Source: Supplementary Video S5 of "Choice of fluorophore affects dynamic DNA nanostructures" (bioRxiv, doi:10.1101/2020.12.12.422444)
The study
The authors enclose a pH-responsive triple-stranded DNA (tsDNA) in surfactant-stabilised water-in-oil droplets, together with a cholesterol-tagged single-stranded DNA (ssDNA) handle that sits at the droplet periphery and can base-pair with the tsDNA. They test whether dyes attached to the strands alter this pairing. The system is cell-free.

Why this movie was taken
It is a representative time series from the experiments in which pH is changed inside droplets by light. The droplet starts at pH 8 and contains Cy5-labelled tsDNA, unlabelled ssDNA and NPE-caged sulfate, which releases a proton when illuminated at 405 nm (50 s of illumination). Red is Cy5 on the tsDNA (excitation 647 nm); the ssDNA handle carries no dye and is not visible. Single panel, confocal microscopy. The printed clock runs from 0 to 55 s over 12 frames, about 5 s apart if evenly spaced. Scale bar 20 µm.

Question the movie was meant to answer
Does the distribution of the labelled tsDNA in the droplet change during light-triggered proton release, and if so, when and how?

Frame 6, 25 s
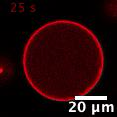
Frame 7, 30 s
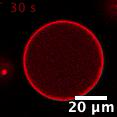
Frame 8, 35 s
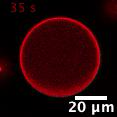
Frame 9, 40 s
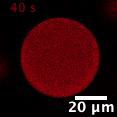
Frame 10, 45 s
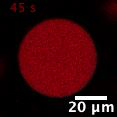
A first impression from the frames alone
Long hold, then abrupt whole-droplet release of Cy5-tsDNA. In the frames, the Cy5 rim lasts through 30 s with only a slight lumen rise, is still bright at 35 s, has collapsed all round by 40 s, and the lumen is nearly even by 45 s. Short DNA is expected to cross a lumen of about 25 µm radius within several seconds, so the wait lies upstream of diffusion. Inference: buffer titration down to a steep triplex-folding range, possibly sharpened because neighbouring handles recapture strands until folding dominates. A late light onset or slow unbinding could give the same curve.

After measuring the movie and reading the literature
DNA leaves droplet edge late, then quickly
In the one droplet filmed, dye-labelled DNA stays at the inside edge for about half a minute while light is meant to release acid, then comes off within about ten seconds, as the source paper already plots for many droplets and attributes to the buffer absorbing the first acid.

The tests that would settle the cause cannot be run on this file: it has no 405 nm log, no pH signal and no change of buffer or light power. What follows separates what is seen from what is inferred.

Seen, in 1 of 1 droplet: the Cy5-labelled triplex DNA stays at the edge while the lumen barely brightens (42.5 to 46.1 grey levels from 0 to 30 s, 49.1 at 35 s), then reaches 100.7 at 40 s and 125.4 at 45 s. The edge-to-lumen ratio falls from 3.85 at 30 s to 1.25 at 40 s. Release is not uniform: at 35 s it has begun along the lower side only, as the droplet shifts by about 3 um. Focus, drift and repeated frames do not explain the event. Rim pixels are clipped, so timing can be used but bound fractions cannot.

This is what the movie was made to show. Figure 3C plots the same hold and step for three constructs and Figure S5 for two more. The text says the buffer delays acidification, and so does the published version. The finding is therefore not new.

The buffer explanation is plausible but incomplete. In a simple model the delay depends strongly on phosphate: 0.5 s almost without it, 34 s at the stated 20 mM, with the light rate set to match. Two results count against buffer alone. With the broad measured pH curve the model rises too early; a steeper curve fits better (rms 0.021 against 0.061). Something must sharpen release: hysteresis, shown for three other dye pairs, or the reader's handle recapture, which remains untested. Also, published pyranine stays flat for 10 s although it should dim from the start of titration. That dye was uncalibrated, so I give it little weight.

The reader's diffusion argument holds more strongly than stated: crossing takes about half a second for an assumed D of 50-100 um2/s.

The printed clock may be one frame late. The movie's midpoint is 38.8 s against a published 33.5 s; a 5 s shift brings all four compared points within 0.6 SD. Against this, one construct differs by 4.4 s between the paper's own two figures, of which readout explains only about 2 s. A slow droplet or batch difference remains possible. The hold is thus 30-35 s on the printed clock; its length under light is not known from this movie.

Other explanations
1. Late light or effective proton release, by about 18-24 s (about 15% as main cause). For: pyranine lag. Against: the legend states 50 s of illumination and Methods simultaneous recording; pyranine was uncalibrated, in other droplets, with large error bars, and read by eye. Missing test: a 405 nm log.
2. Slow or hysteretic duplex dissociation (about 15% as main cause; likely contributor to sharpness). For: dissociation at lower pH than formation; with Alexa488 handles, pH-8-preincubated complexes remain bound down to about pH 5.6. Turning points depend on dye. Against: slow unbinding at a constant rate predicts a gradual early rise, not a hold. S4 does not include the unlabelled handle filmed here.
3. Printed clock about one frame late (about 60%; changes the printed delay, does not cause it; 1 of 1 movie). For: midpoint 38.84 s against 33.5 s published for the unlabelled handle; at 35 and 40 s the droplet lies 4.2 and 3.1 SD below the Fig. 3C means (by eye), but within 0.6 SD at all four points after a 5 s shift; slopes 0.288 and 0.290; 12 frames over 55 s for 50 s of light. Against: the paper's own Cy3/Cy5 pair has 40.7 s in Fig. 3C and 36.3 s in Fig. S5. Readout explains about 2.1 s of that (38.8 against 36.7 s here), leaving about 2 s between experiments. A slow droplet, batch difference or mislabelled construct (Alexa488: 38.0 s) cannot be excluded.
4. Diffusion-limited filling: effectively excluded as the 30 s wait; 0.3-0.6 s for assumed D 50-100 um2/s.
5. Focus, drift, bleaching or splicing as the source of the main event: about 2%.

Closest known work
Nearest: PMC8053122 (passages opened), the published NAR 2021 version of this preprint: same experiment, turning points and buffer explanation; it adds exact droplet numbers (26, 23, 24; pyranine 5). Nothing in the reader's main finding is left as new; only the clock mismatch and the pyranine-titration mismatch were not found there, in the passages read.
PMC8233306 (passages opened): same kind of triplex/cholesterol handle in droplets, pH driven by E. coli or flushed acid/base; midpoint 6.05, detachment at lower pH than attachment. No caged proton in the passages returned.
PMC10220649 (abstract only): NPE-caged proton triggers viral fusion on liposomes; different readout.
PMC7986157 (abstract only): photoacid drives DNA triplex links in bulk.

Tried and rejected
Repeated or spliced frames: none. Droplet shrinkage: explained by edge definition. Focus or drift as cause of the lumen rise: rejected, though a 3 um shift coincides with the first release frame. Choice of inner radius: midpoint stable at 38.6-38.9 s. Starting pH above 8 as cause of the pyranine lag: does not improve the fit. My own earlier statement that the static pH curve is enough to explain the sharp step: withdrawn, since a steeper curve fits clearly better. Mass balance of rim and lumen: abandoned because of clipping. One-sided start: real in the pixels, one droplet only, a separate observation.

